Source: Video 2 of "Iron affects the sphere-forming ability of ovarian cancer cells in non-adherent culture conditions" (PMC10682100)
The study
The authors grow two human ovarian cancer cell lines, HEY and PEO1, as floating 3D spheroids in ultra-low attachment plates, with or without extra iron (100 µM Fe3+, given as ferlixit), and test how iron handling relates to spheroid formation, invasion and cell survival.

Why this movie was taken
It belongs to the invasion assay. Spheroids are placed in round-bottom wells, embedded in Matrigel, covered with complete medium and imaged on a Leica THUNDER DMi8 microscope. Movies 1-2 are HEY spheroids and movies 3-4 are PEO1. From the order, this one is probably HEY with extra iron, but the file has no descriptive caption and the frames do not name the treatment, so it could be the untreated HEY spheroid. Single greyscale panel; no fluorescent marker is mentioned. The printed clock runs from 0 to about 15 h over 126 frames (about 7 min apart if evenly spaced). No scale is given for the movie.

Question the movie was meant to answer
Does the spheroid's outline or area change over time in Matrigel, and do cells move into the surrounding gel or not?

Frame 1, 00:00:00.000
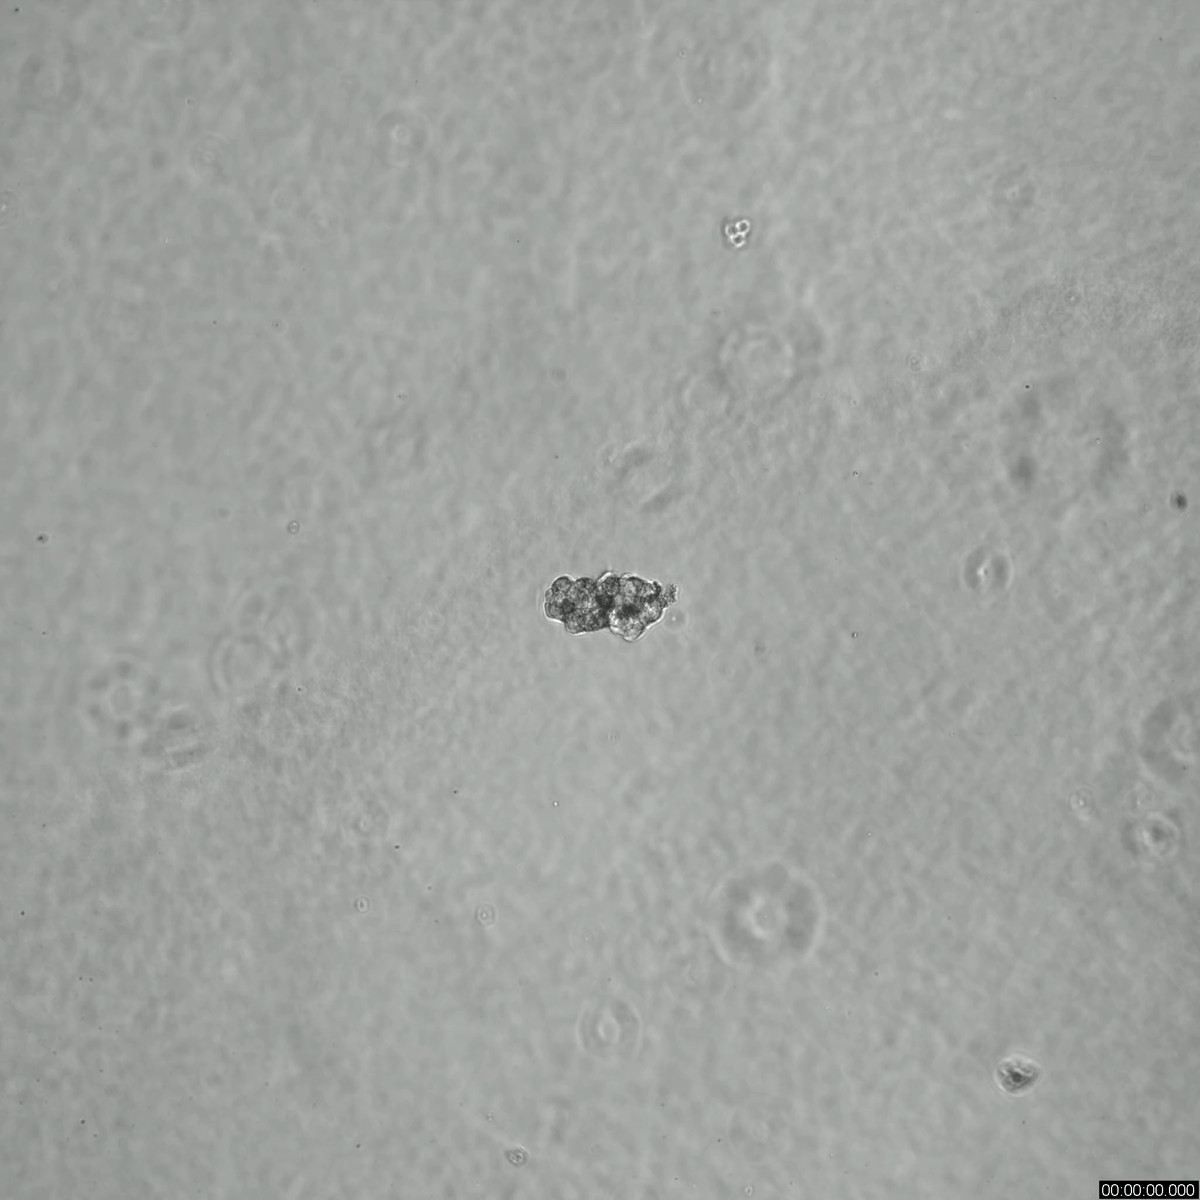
These HEY ovarian cancer cells form a small, floating-grown cluster now embedded in Matrigel, a laminin- and collagen IV-rich basement-membrane gel. Cells that lose their substrate normally survive by holding on to one another: cadherins and other contacts join neighbours, and actomyosin tension then pulls the aggregate into a compact ball. Once matrix surrounds them, integrins can grip it, and cells may push out actin-based protrusions, loosen or digest the gel and crawl away, singly or in strands. Iron could shift this balance either way, since it feeds growth and metabolism, but in excess it drives Fenton chemistry, lipid peroxidation and possibly ferroptosis. The treatment here is not named, though extra iron is likely from the movie order.

At time zero the cells are joined but poorly compacted: rounded cells bulge individually from an elongated, lobed outline, and many boundaries between them remain visible. The dark patches probably reflect overlapping cells, and cannot be read as death or iron. A granular fragment at one tip may be a dying cell or debris. No cell extends a protrusion into the gel, and the surrounding matrix holds only a few scattered small bodies, so invasion has not visibly begun. This outline is the baseline.

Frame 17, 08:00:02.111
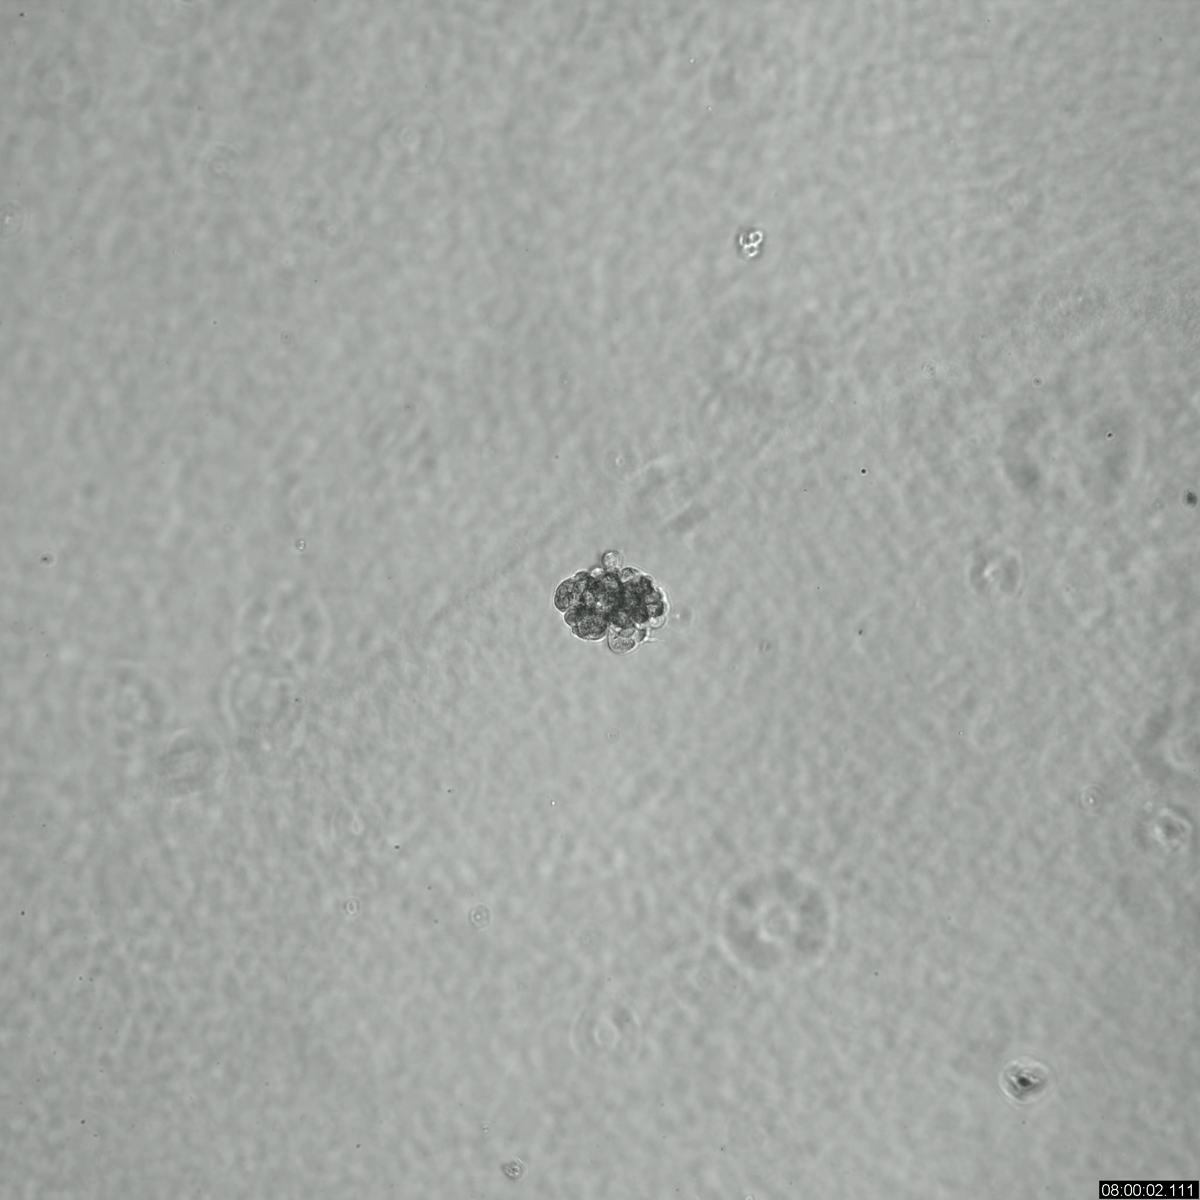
The HEY cells are pulling themselves into a rounder mass while a few at the rim probe the gel. The cluster has shortened by about a sixth along its long axis and widened by more than a third across it, and its interior is darker with fewer clear boundaries. Its projected footprint has grown slightly rather than shrunk, so the cells have rearranged and probably stacked deeper under actomyosin tension and cadherin contacts; tighter packing itself is not shown.

A thin process bulged from one long side within 0.5 h, reached nearly full length by 2 h and kept that reach until about 3.5 h while thickening from its base. By 4.5 h a blunt cell body filled it, and that body then rounded up, still attached. Actin-driven extension was probably followed by the cell squeezing partway out, without enough integrin grip to leave. A second thin process stood at one end from about 4.5 to 7 h and then withdrew, and a spike projects from the pale cells on the opposite side. No cell has visibly detached: this is exploration, not yet invasion. The granular tip fragment is no longer distinct, its fate unclear.

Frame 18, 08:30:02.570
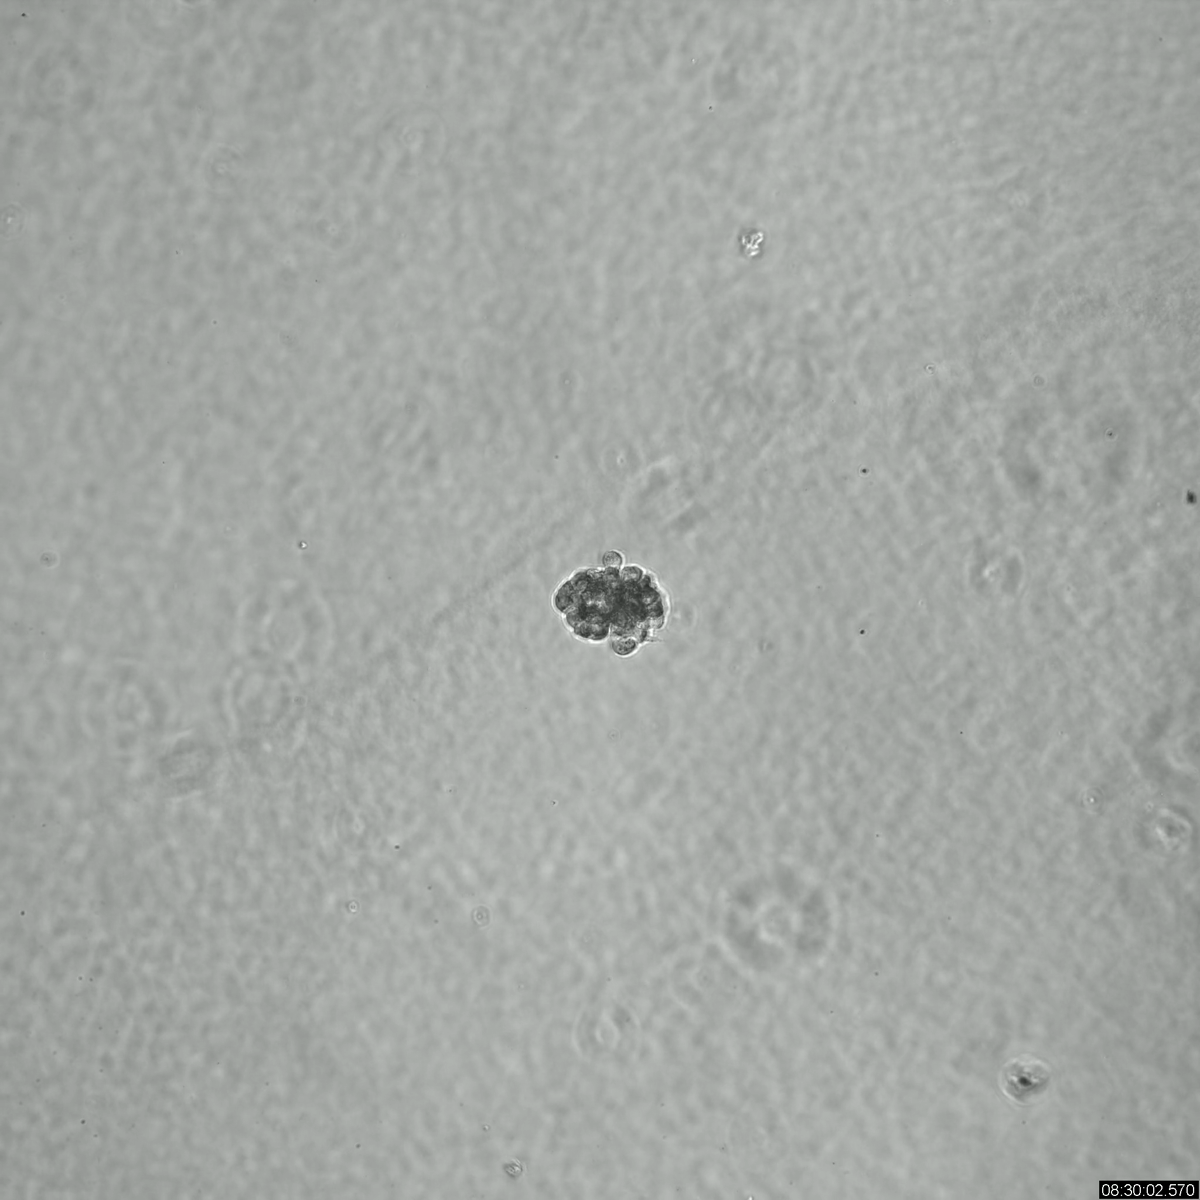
The HEY cluster holds its shape over this half hour: its cells stay bound together and none visibly enters the Matrigel. The brighter rim and sharper cell edges come mostly from a focus shift, since the separate small body in the gel changes appearance too, so they do not show swelling, tighter packing or death.

The rounded cell on one long side remains joined to its neighbours and has gained no clear distance. On the opposite side, the outermost pale cell looks rounder and more separate from the cell beside it, but focus could account for much of that. The spike next to it persists with about the same reach. Filopodia often turn over within minutes in other cells, so this one may be steadied by integrin contact with the matrix, or may be a retraction fibre. With no cell body following it, traction is probably still too weak to overcome cell-cell adhesion and gel confinement.

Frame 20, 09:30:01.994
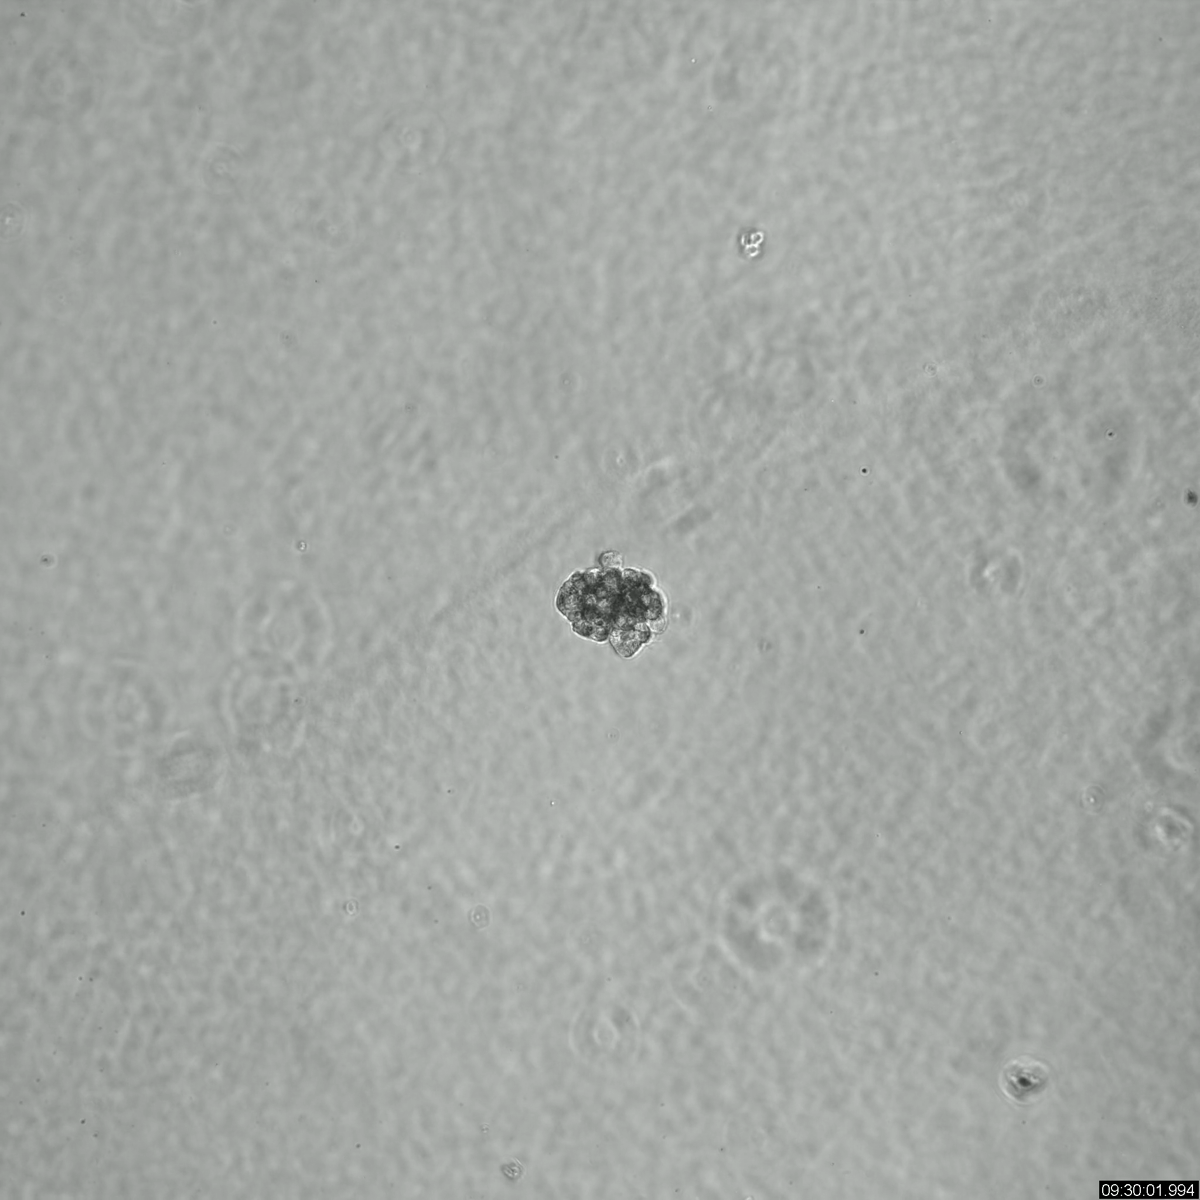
The HEY cluster has withdrawn a probe and re-formed the lobe beside it, without releasing any cell. The pale cell that looked rounded and separate at 8.5 h now forms part of a broad, tapered lobe, with its boundary against the neighbouring cell hard to see. This probably reflects cells spreading over each other as cadherin contacts and cortical tension shift. Focus has changed again, so the lost boundary does not prove tighter adhesion, but the earlier hint of separation did not lead to detachment.

The adjacent spike is no longer visible by 9.5 h, most likely retracted, although part could lie out of focus. That weakens the idea that it was stably anchored to the matrix. The lobe's tip has barely gained ground, so its taper could be a weak push into the Matrigel or simply rearrangement. The cell on the opposite side has become less round and leans slightly, still attached. The rim is active, but the outline has not expanded appreciably.

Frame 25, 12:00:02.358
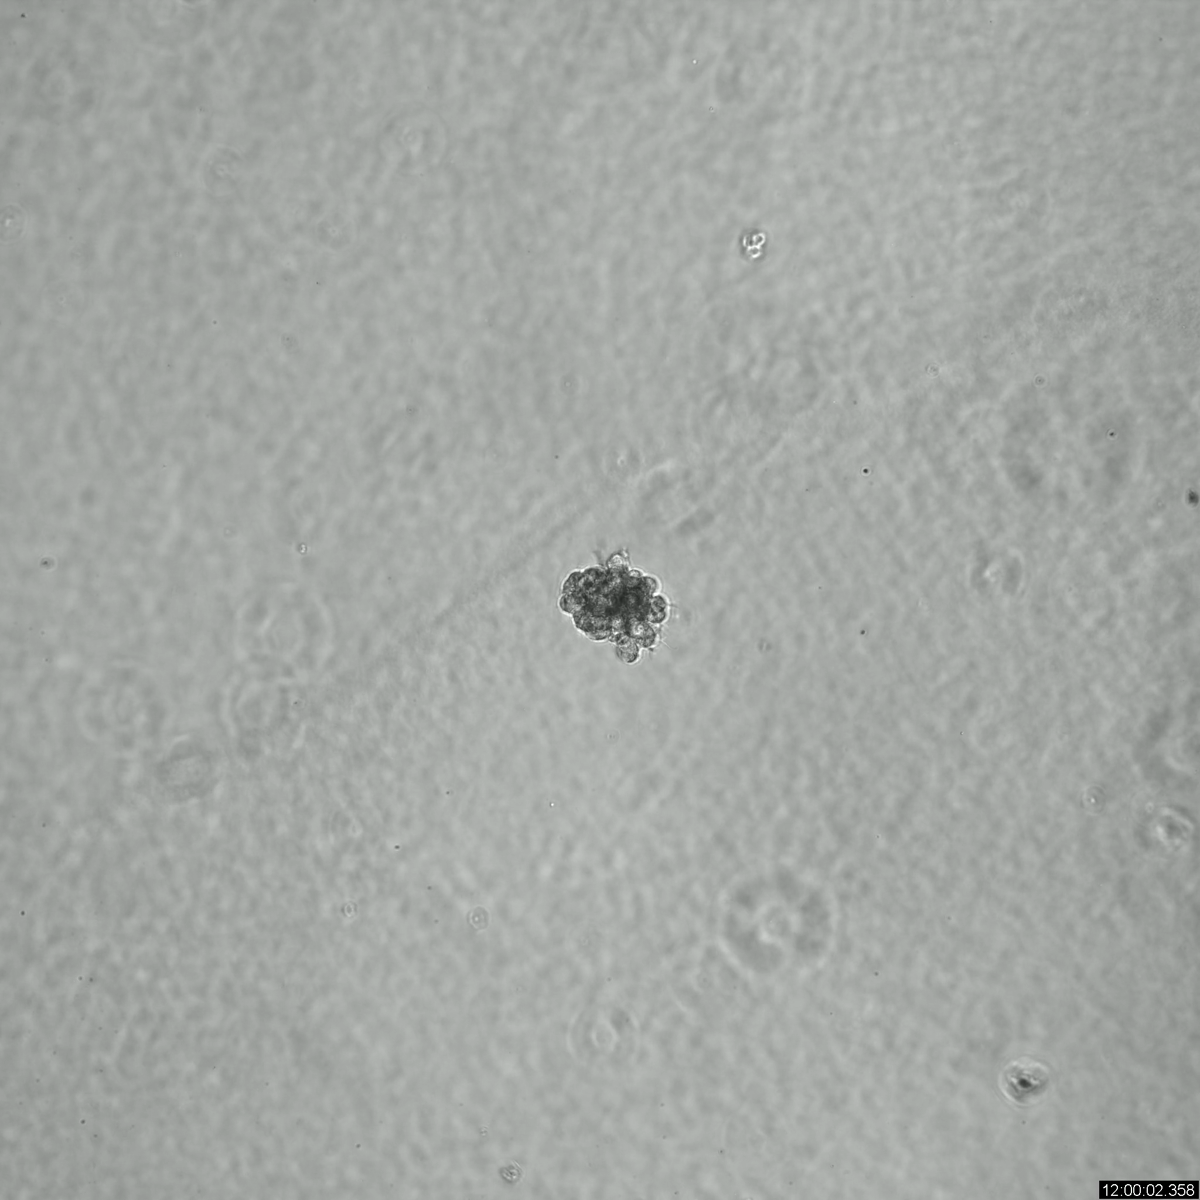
The HEY cluster is probing the Matrigel from more places at once, yet still keeps its cells. Fine spikes appear beside the lobe by about 10.5 h and around the cell on the opposite long side by about 11 h. By 12 h that cell has a pointed, beaded tip with a separate spike beside it, and short processes also project from one end. These are probably actin-based protrusions testing integrin grip, though retraction fibres are possible and focus may affect how many are visible.

The tapered lobe has resolved into rounded cells, the outermost joined through a narrower base. Its tip has advanced only a small fraction of a cell width, so cells probably rearranged under cortical tension rather than forming an invading strand. Individual cells also bulge more around the rim, suggesting that smoothing of the surface has partly reversed. The main body's length has barely changed: protrusion has increased, but no cell body has escaped.

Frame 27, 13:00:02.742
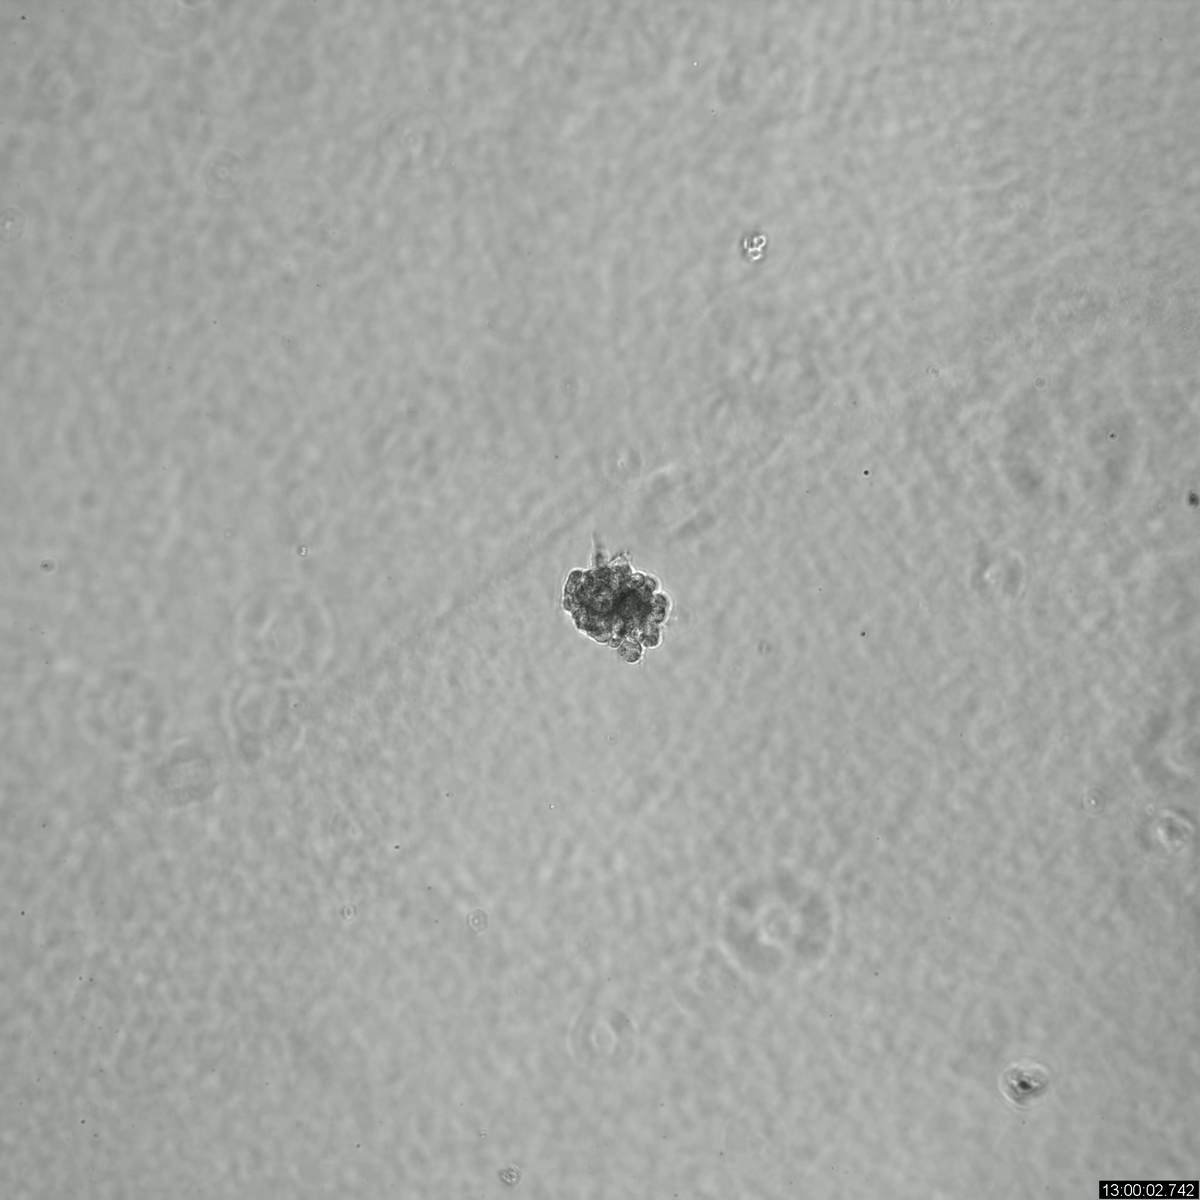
One HEY cell is now making the cluster's strongest push into the Matrigel seen since the early probe. The spike that stood beside the beaded cell at 12 h is longer by 12.5 h, and by 13 h it reaches roughly one and a half cell widths from the rim. Its base has widened into a dark column, so cytoplasm, or part of a cell body, is probably moving in behind an actin-driven tip. A retraction fibre would not be expected to lengthen and thicken without a cell moving away, so that reading is now less likely for this spike. The early process on this side also extended and then shortened, so lasting grip on the matrix is not yet shown.

The neighbouring beaded cell has changed from rounded to wedge-shaped, perhaps by spreading against the cluster. Elsewhere the spikes at one end and beside the lobe are mostly gone, probably retracted, though focus could hide some. The lobe's outer cell remains attached, and no cell has escaped.

